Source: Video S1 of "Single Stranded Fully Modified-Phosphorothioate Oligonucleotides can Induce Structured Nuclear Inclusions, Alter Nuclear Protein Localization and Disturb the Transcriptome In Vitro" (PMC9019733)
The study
The authors transfect cultured human cells with synthetic antisense oligonucleotides of different chemistries and examine what the chemistry itself does to nuclear proteins and to the cells, apart from any intended effect on a target RNA.

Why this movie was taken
It is one of four live-cell recordings that compare treatments. Here the cells receive a single-stranded, fully 2' O-methyl-modified oligonucleotide on a phosphorothioate (PS) backbone, delivered with a lipid transfection reagent; the others show a DNA phosphodiester oligonucleotide, a PS oligonucleotide annealed to a DNA strand, and reagent alone. The cells are U2OS (human osteosarcoma line) with the endogenous SFPQ gene tagged with GFP. Green reports SFPQ, a nuclear RNA-binding protein found in paraspeckles. Single panel, one field, one colour. Imaging began immediately after transfection, one frame per hour; the printed clock runs from 1 to 48 h. Scale bar 10 µm. The exact oligonucleotide sequence and dose (100 or 150 nM) are not stated for this file.

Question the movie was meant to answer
What, if anything, happens to the distribution of SFPQ and to the cells during the two days after transfection with this oligonucleotide?

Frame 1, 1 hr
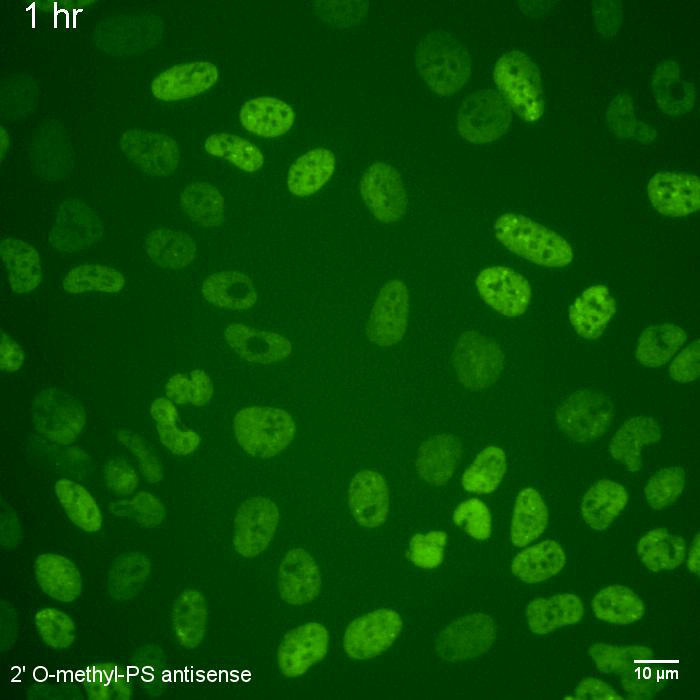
These U2OS cells carry GFP on their own SFPQ, an RNA- and DNA-binding protein of the DBHS family that works in transcription, splicing and DNA repair. SFPQ pairs with itself or with NONO. Most of it moves through the nucleoplasm, while a fraction gathers on the long noncoding RNA NEAT1 to build paraspeckles. The oligonucleotide enters in lipid complexes, must escape endosomes, and can then reach the nucleus. Its full 2' O-methyl modification prevents RNase H1 from cutting a paired RNA, but in other studies PS backbones bind many nuclear proteins, SFPQ and NONO among them. The experiment therefore asks whether this chemistry alone can pull SFPQ from its normal partners and harm the cells.

At 1 h SFPQ still looks close to its normal state: it fills the nuclei, leaves the cytoplasm nearly dark, and is excluded from rounded holes that are most likely nucleoli. Small bright foci in many nuclei are probably paraspeckles, though no NEAT1 marker confirms this. Cells differ widely in SFPQ signal, through expression or focal height. Several nuclei are already lobed or indented, and a few are compact and bright; so early, this probably reflects the culture's baseline or handling rather than the oligonucleotide, whose uptake is not visible here.

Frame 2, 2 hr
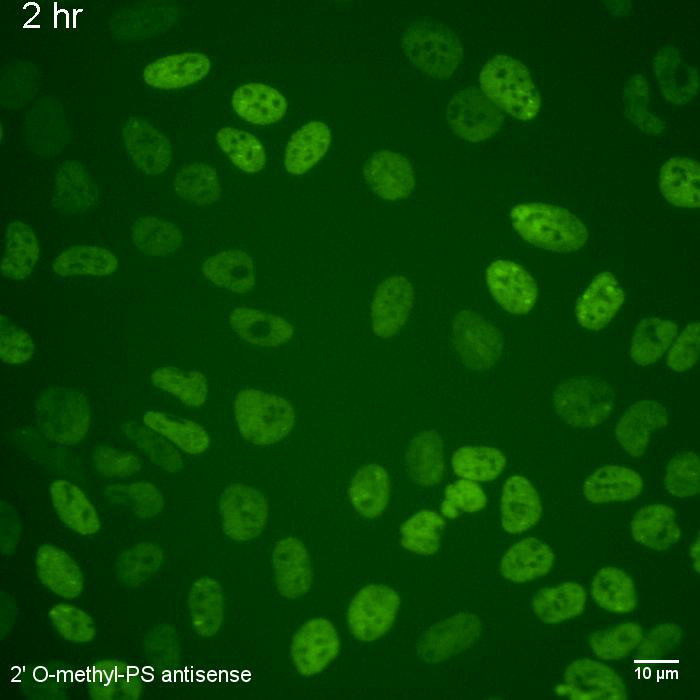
SFPQ has not been visibly redistributed by the second hour: it still fills the nucleoplasm, spares the probable nucleoli, and forms only small foci much like those at 1 h. Either too little oligonucleotide has escaped endosomes and reached the nucleus, or its binding to SFPQ does not yet alter the pattern.

What changes is nuclear shape, mostly toward normal. Two neighbouring nuclei that were deeply lobed or bent have become smoother, elongated ovals, a lumpy bright nucleus has rounded out, and one compact nucleus has enlarged and regained darker internal regions. This recovery supports a temporary cause over lasting damage: probably cells respreading after handling, or some daughters expanding and decondensing their nuclei after a recent division, though no mitosis was seen. One compact nucleus instead now has small side lobes, so recovery is not uniform, but a single cell cannot be blamed on the oligonucleotide.

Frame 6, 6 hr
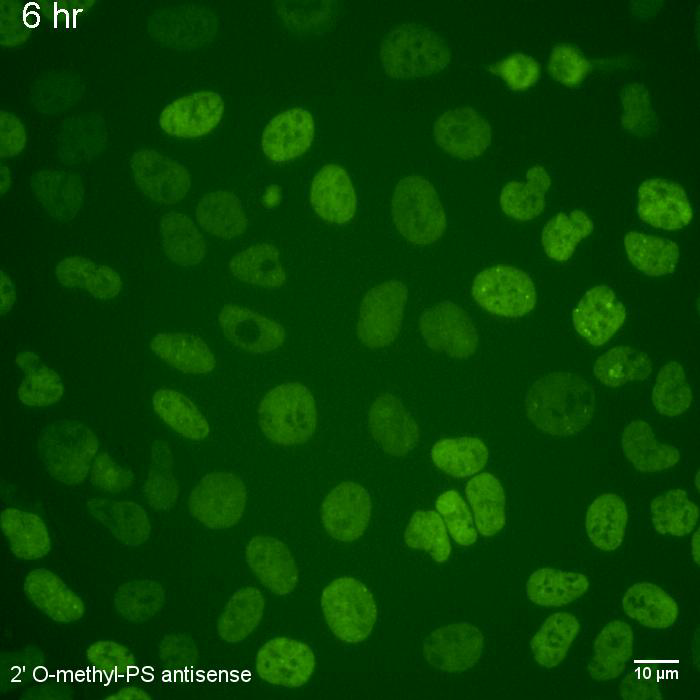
The cells are still cycling. Between 5 and 6 h, two large nuclei are each replaced by a pair of smaller ones. One pair has rounded bodies with SFPQ spread into cytoplasm and thin tails, as expected just after the nuclear envelope has broken down in mitosis and before reimport is complete. The other pair has already confined SFPQ to lobed nuclei, so new daughters can be lobed at first. This supports recent division as one source of the early irregular shapes. The compact nucleus with side lobes smooths into an oval by 5 h, so I now read those lobes as mostly transient.

One cell probably dies: its nucleus collapses into a small bright ball between 3 and 4 h, then fades to a remnant. A single death cannot be assigned to the oligonucleotide.

Most interphase nuclei keep diffuse SFPQ. One lobed nucleus shows a brighter clump at 6 h, perhaps merged paraspeckles or an early redistribution, but it needs to persist and recur elsewhere.

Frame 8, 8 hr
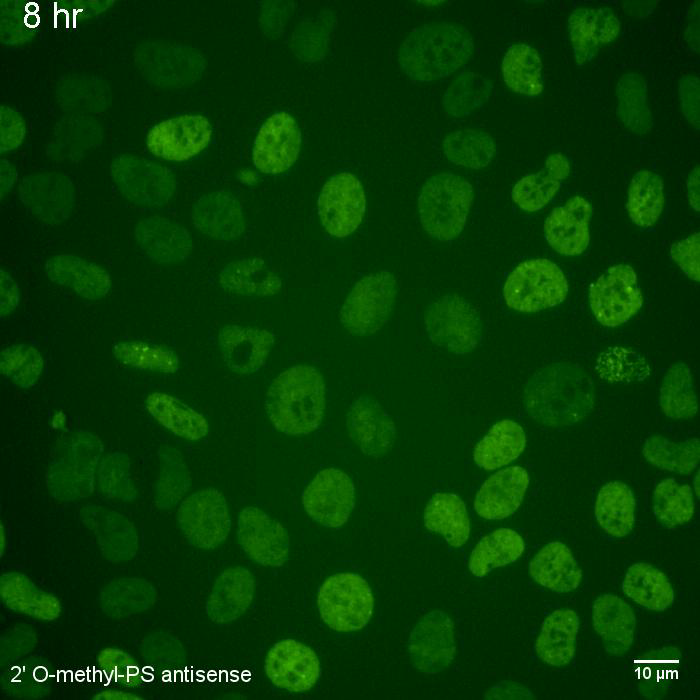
SFPQ is now being reorganised inside individual nuclei. The clump seen at 6 h was the start: by 7 h granules fill that lobed nucleus, and by 8 h SFPQ forms a dense mesh of grains and short strands with dark nucleoplasm between them. The diffuse pool has probably been drawn into assemblies, too many and too fine for a few merged paraspeckles. The nucleus keeps its size and does not collapse, which argues against simple apoptosis, though early stress is possible. Two other nuclei gain several distinct foci, so the change may be recurring. In other studies PS oligonucleotides build nuclear assemblies with DBHS proteins; uneven endosomal escape could explain why so few cells respond, but the oligonucleotide is not visible.

Most neighbours keep diffuse SFPQ and cycling continues. The two tailed daughters have reimported SFPQ, and another cell rounds at 7 h and yields two nuclei by 8 h.

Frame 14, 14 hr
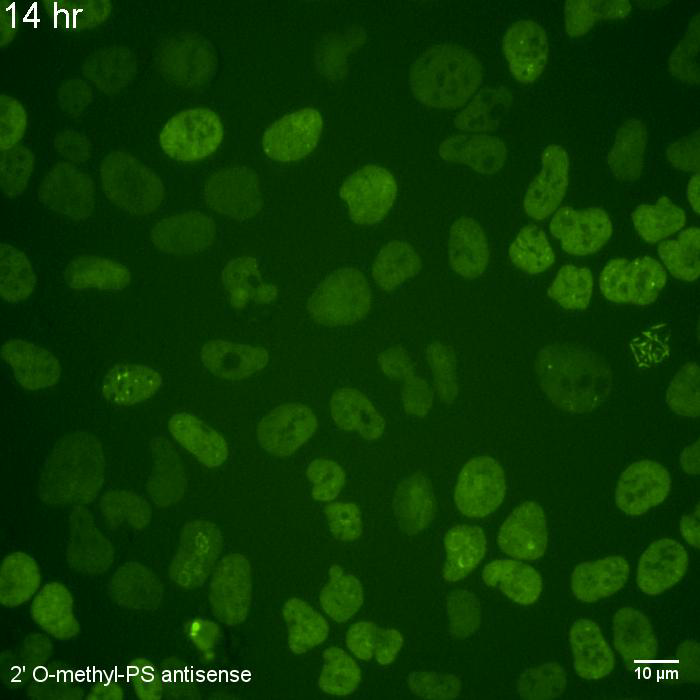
SFPQ in the mesh-filled nucleus has coarsened from grains and short strands into straight rods a few micrometres long. The nucleoplasm between them is now almost dark, so nearly all its visible SFPQ is in assemblies. Gradual elongation suggests ordered polymerisation: SFPQ forms filaments through its coiled coils in other work, and the PS oligonucleotide may scaffold this, although it is unseen.

Redistribution is now recurring. The elongated nucleus with foci gains larger granules, another develops beaded, looping strands from about 10 h, and a third gains a curved strand. These cells still keep a diffuse pool, and most neighbours remain largely diffuse, consistent with uneven delivery.

At least five cells divide, so the culture is not arrested. Several daughters stay lobed for hours, possibly from faulty nuclear reassembly, though lobes were present at 1 h. One nucleus breaks into lobes with small satellites, and a granule-bearing nucleus appears to collapse around a bright clump by 14 h. This hints at toxicity, but the rod-bearing nucleus persists.

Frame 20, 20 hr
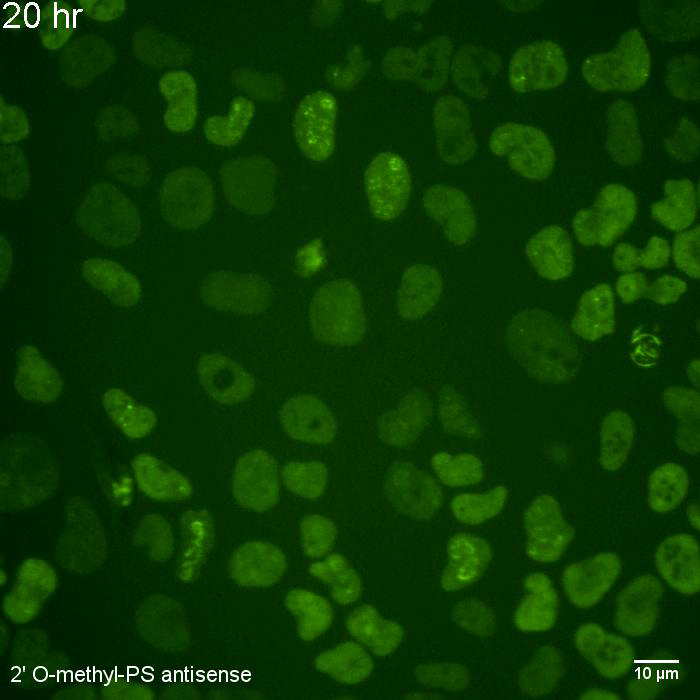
SFPQ assembly is spreading and maturing. In the rod-bearing nucleus the rods become longer, curved filaments arranged like a basket, as though they bend against the nuclear boundary, while the nucleus rounds and shrinks slightly. The beaded-strand nucleus thickens its strands from about 17 h, loses diffuse SFPQ and narrows. Two bright nuclei with mostly diffuse SFPQ at 14 h fill with granules by 18 to 20 h, consistent with delayed or uneven oligonucleotide delivery. The process may be partly reversible: the granular oval nucleus keeps only a few foci, although focus could contribute.

Toxicity now looks stronger. The nucleus with satellites shatters into bright pieces between 16 and 17 h, then condenses; a dim, bean-shaped nucleus does so between 18 and 19 h. These collapses look apoptotic, but the second nucleus had no obvious assemblies and the filamentous nuclei persist, so visible assembly and death are not tightly coupled.

At least three cells still divide, and their daughters are often lobed, possibly through faulty nuclear reassembly.

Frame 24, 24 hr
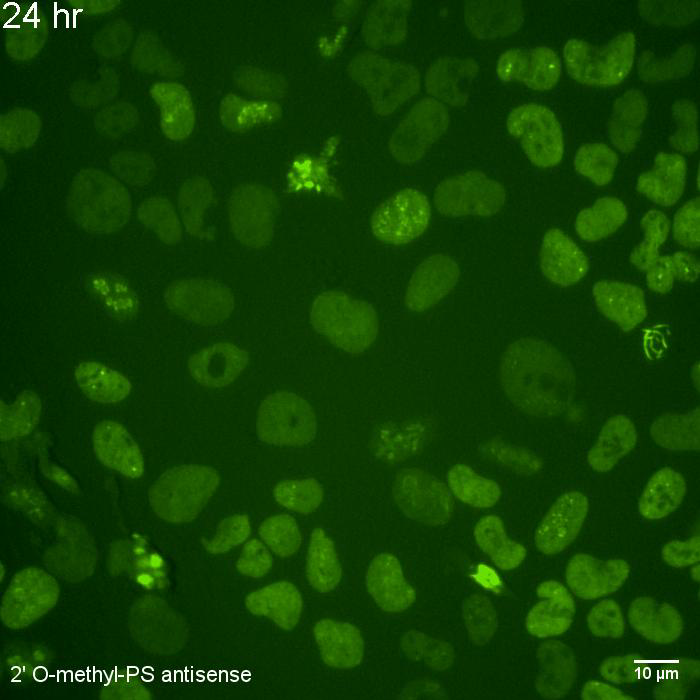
SFPQ assembly now looks more closely tied to cell death. Three nuclei full of SFPQ assemblies collapse: one granular nucleus narrows into bright patches by 22 h and then becomes a ragged, lumpy body; another clumps at 21 h, breaks up at 22 h and shrinks to a bright remnant; the beaded-strand nucleus breaks into lumps between 22 and 23 h. This corrects my view that assembly and death are only loosely coupled. These three built their assemblies over hours and then collapsed in one or two, as if a threshold triggers apoptosis, though no caspase marker confirms it. A fourth case is faster: a large, dim nucleus at the margin of the field is diffuse at 21 h, granule-filled at 22 h and ragged by 24 h, so neither size nor low SFPQ signal prevents conversion. Lost SFPQ function, other captured proteins or oligonucleotide load could each be responsible.

Assembly alone is not immediately lethal: the filament basket persists, as does one granular oval nucleus. New cells are also affected: a nucleus loses diffuse SFPQ to granules from 22 h, a bent one gains a large clump, and a dim one turns granular by 24 h.

At least three other cells divide, so the response remains uneven.

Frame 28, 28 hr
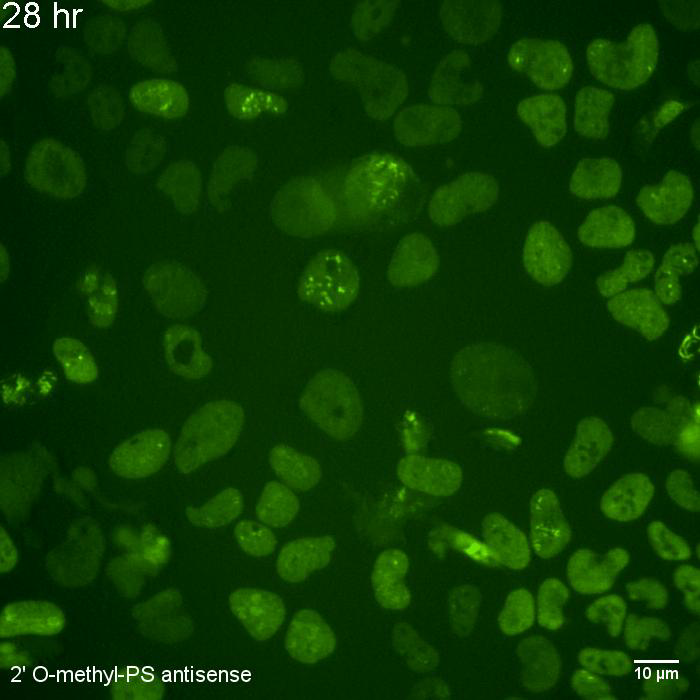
SFPQ assembly is spreading to more nuclei, and assembly-bearing nuclei keep collapsing. Two dim granular nuclei condense and then flatten into narrow remnants within about two hours, a third dim nucleus breaks into a ragged arc by 27 h, and another, near an edge of the cell group, turns granular by 26 h and narrows by 27 h. This strengthens the case that heavily loaded nuclei reach a death threshold, although no caspase marker confirms apoptosis.

Abrupt conversion recurs: a nucleus that appears diffuse at 27 h carries bright granules around dark holes at 28 h, as expected if nucleation is the limiting step. Another nucleus slowly turns granules into short, crossing rods, supporting ordered SFPQ polymerisation. The filament basket and one clumped nucleus still persist, so survival after assembly varies.

At least two neighbours divide. SFPQ spreads through one mitotic cell around a dark, probably chromosomal, band at 26 h, before entering irregular daughter nuclei.

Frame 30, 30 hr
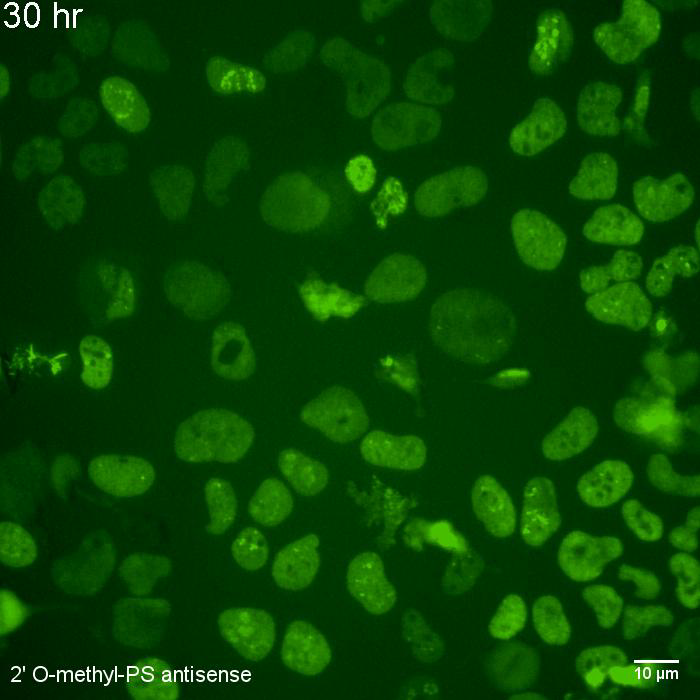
Nuclear breakdown can now follow SFPQ assembly within a couple of hours. The nucleus that was diffuse at 27 h and granular at 28 h becomes a spiky heap of bright pieces by 29 h, then a compact ragged body. This suggests that sudden, heavy conversion can precede collapse by only an hour, although one process could cause both. The long-lived filament basket remains at 29 h but is gone by 30 h, with a small bright ball close to its place. It may have collapsed at last, but it lay at the very margin of the field, so it could also have moved out of view; its fate stays open.

One granular cell, hazy with SFPQ outside its nucleus at 28 h, yields two clusters and then two compact bodies. It may have divided while carrying assemblies, or its nucleus may have fragmented.

Recruitment continues: a nucleus with few foci fills with granules by 30 h, while a pair of granular clusters grows branched needles, supporting ordered polymerisation. A largely diffuse cell appears to divide, so the culture remains uneven. The 30 h frame is brighter overall, so I rely on pattern.

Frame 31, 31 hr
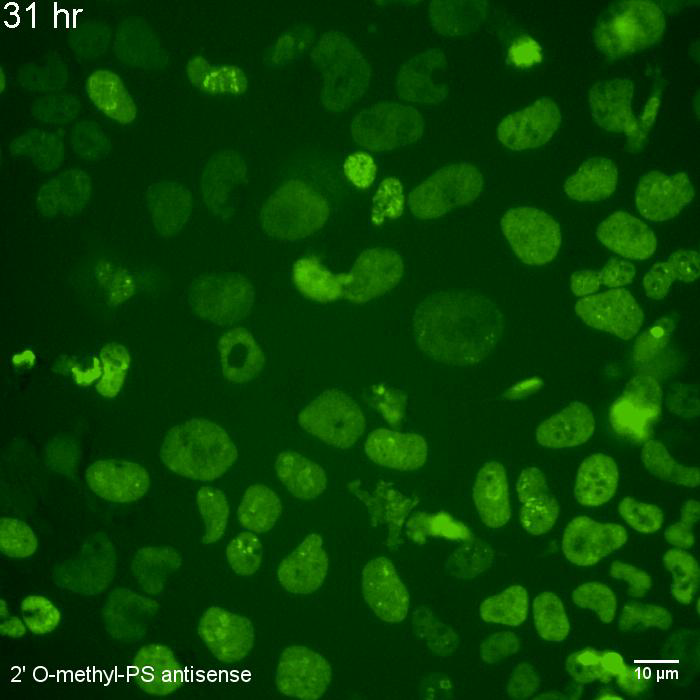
SFPQ assemblies are again followed by nuclear breakdown. One granule-filled nucleus among the brighter cells at 30 h is a compact, ragged ball an hour later, probably apoptotic, and the branched needles condense into two dense lumps. If these lumps are the needles' remains, even ordered assemblies do not keep a stable form once the nucleus fails, although their boundary was already hard to see.

Other loaded nuclei are deforming without yet collapsing. One granular oval pinches into two unequal lobes, both holding granules, and another carries a smooth side lobe beside its granular part. Both could reflect a weakened envelope or lamina, chromatin rearrangement, or the start of fragmentation; no marker separates these.

Recruitment continues, as a dim, previously diffuse nucleus gains several bright granules. Cycling also continues: a rounded dim cell and a bright tailed cell are each replaced by what look like paired daughter nuclei. Most other nuclei remain diffuse, so the response is still uneven.

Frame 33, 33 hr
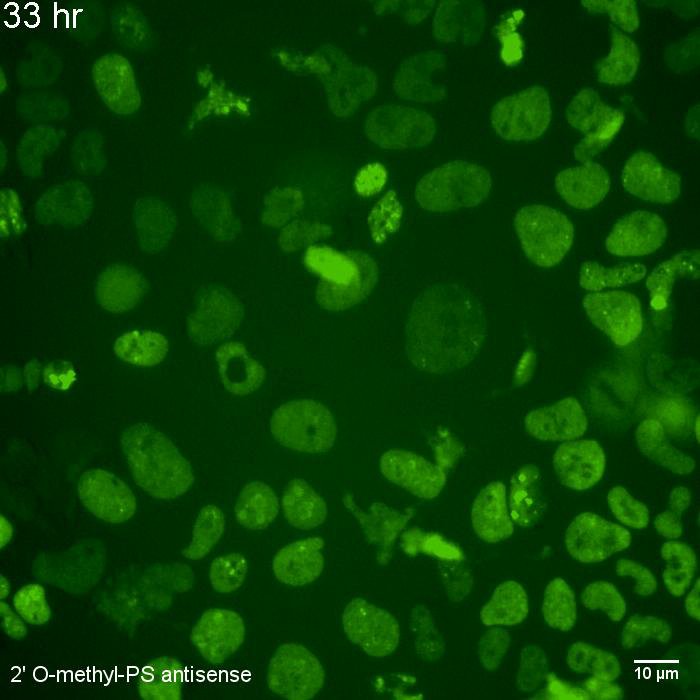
SFPQ assemblies now coarsen as well as form. In the granular nucleus that had pinched into two lobes, the waist relaxes by 32 h, and by 33 h its many small granules have become a few large, partly angular bodies in a dimmer nucleoplasm. They probably fused, or the larger ones grew at the expense of the smaller. The pinch was therefore not the start of fragmentation, one of the options I gave at 31 h.

The granular nucleus with the smooth side lobe does fail: it condenses within an hour, then spreads into a ragged, branched remnant. A nearby dim nucleus with foci shrinks to a granular strip, and another dim one becomes a ragged, speckled patch, so low SFPQ signal does not protect cells.

One large, diffuse nucleus releases SFPQ through its cell at 32 h and is replaced by two irregular daughters, while another hazy cell shows a dark band, probably mitotic chromosomes. Division thus continues beside death, and most nuclei still keep a diffuse pool.

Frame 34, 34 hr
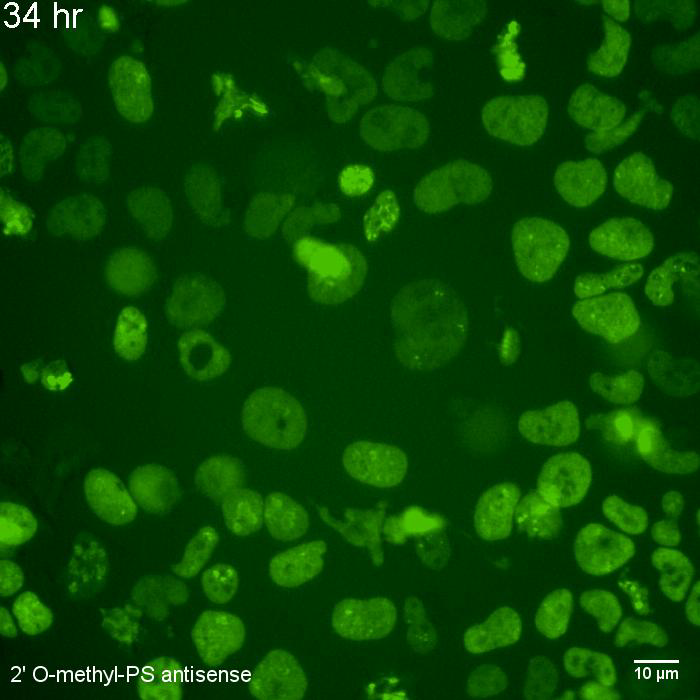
Some nuclei now pass from diffuse SFPQ to assembly, or even to breakdown, between hourly frames. A smooth, curved nucleus is apparently replaced by a ragged, granule-filled remnant without a visible loaded stage. Either assembly and collapse both ran within the hour, or early failure released SFPQ into clumps, so visible assembly need not always come first. A dim, diffuse nucleus narrows and fills with granules, fitting abrupt nucleation.

The nucleus with a few large, angular bodies loses its sharp outline and becomes a ragged, hazy mass that still holds some of them. Its envelope is probably failing, so the relaxed pinch at 33 h was a reprieve rather than recovery; entry into mitosis is less likely but not excluded.

Division continues: a large, diffuse oval nucleus is replaced by two rounder, smaller ones, probably daughters. The cell with the dark mitotic band is replaced by two dim, irregular, tailed nuclei, as expected of daughters that have reimported SFPQ. Two much brighter compact bodies overlap one of them, but they sit in a bright haze that already lay beside the mitotic cell at 33 h, so they probably belong to rounded or dying cells above the layer.

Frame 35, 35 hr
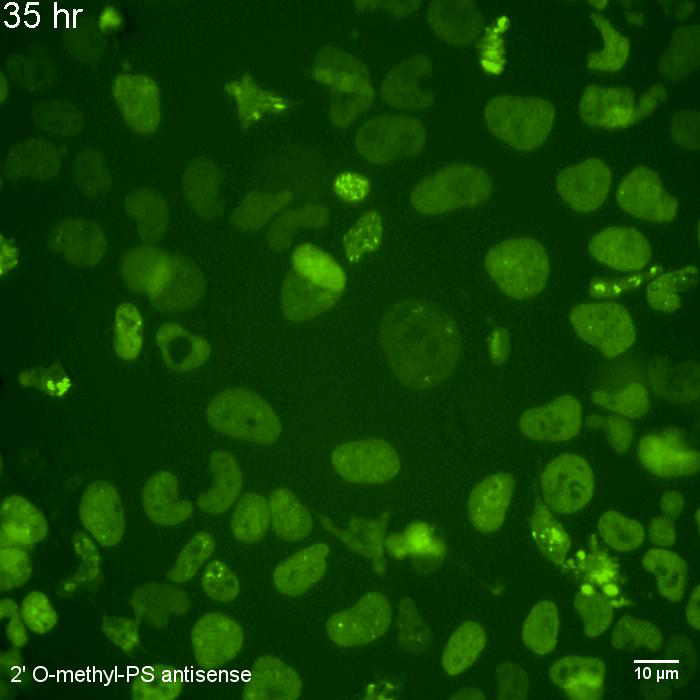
Nuclear failure is again fast enough to hide its own first steps. A large nucleus with diffuse SFPQ and a dark, probably nucleolar hole at 34 h appears to have become a spray of ragged clumps and compact bright balls, probably apoptotic fragments, though a neighbouring granular remnant may contribute. With no loaded stage caught, this second such case keeps both options from 34 h open: assembly and collapse within an hour, or failure first and clumping afterward.

Elsewhere assembly does come first. A narrow nucleus with few foci loses much of its diffuse SFPQ to a row of large granules, and a dim granular nucleus shrinks to a curved strip. A hazy granular cell draws into a spindle with granules and tapered SFPQ outside any clear nuclear edge, so its envelope is probably leaky.

The two tailed daughters of the cell with the mitotic band keep diffuse SFPQ and become easier to see as the bright bodies leave them. A single bright, hazy mass now lies over a neighbouring curved nucleus instead, fitting a rounded or dying cell above the layer rather than a daughter.

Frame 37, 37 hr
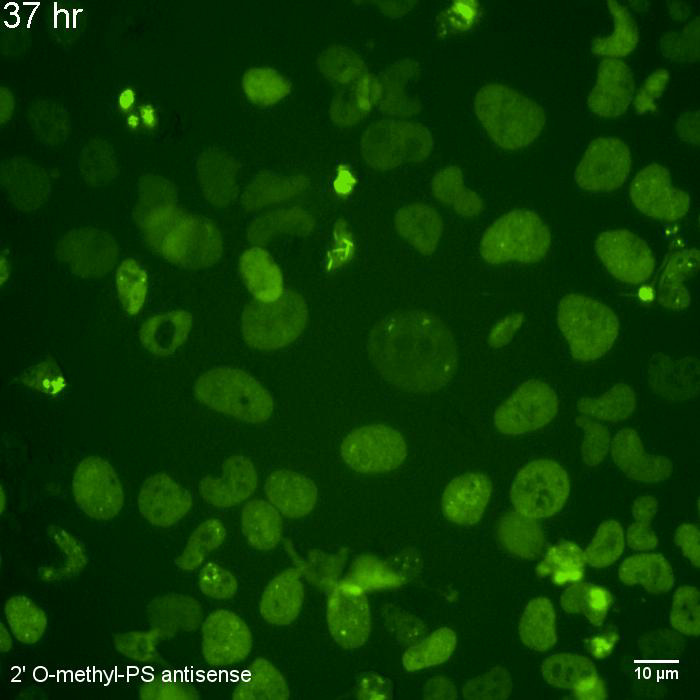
SFPQ assembly and nuclear collapse can both finish within two hours, and here the order is visible. Two separate nuclei that look diffuse at 35 h fill with granules by 36 h, then break down by 37 h: one becomes a cluster of dense bright balls, the other a ragged compact body. This favours rapid assembly before failure as the explanation for the two cases whose loaded stage was missed, though it cannot settle them. The first is the nucleus that carried a clump at 28 h; its clump had thinned to curved strands and largely faded by 35 h, so assemblies can disperse without protecting the cell from a second, fatal conversion. The collapses look apoptotic, but no marker confirms that.

Nuclei that were already loaded follow different paths. In one, granules become thin strands and then straight, bright rods as the nucleus shrinks, again fitting ordered polymerisation. Its rounder neighbour condenses into a compact clump, and the narrow nucleus with a row of granules ends as a small ball.

A large diffuse nucleus meanwhile gives way to two dim, enlarged areas at 36 h, then two smaller nuclei, as expected if mitosis releases SFPQ and the daughters reimport it. Many nuclei remain diffuse.

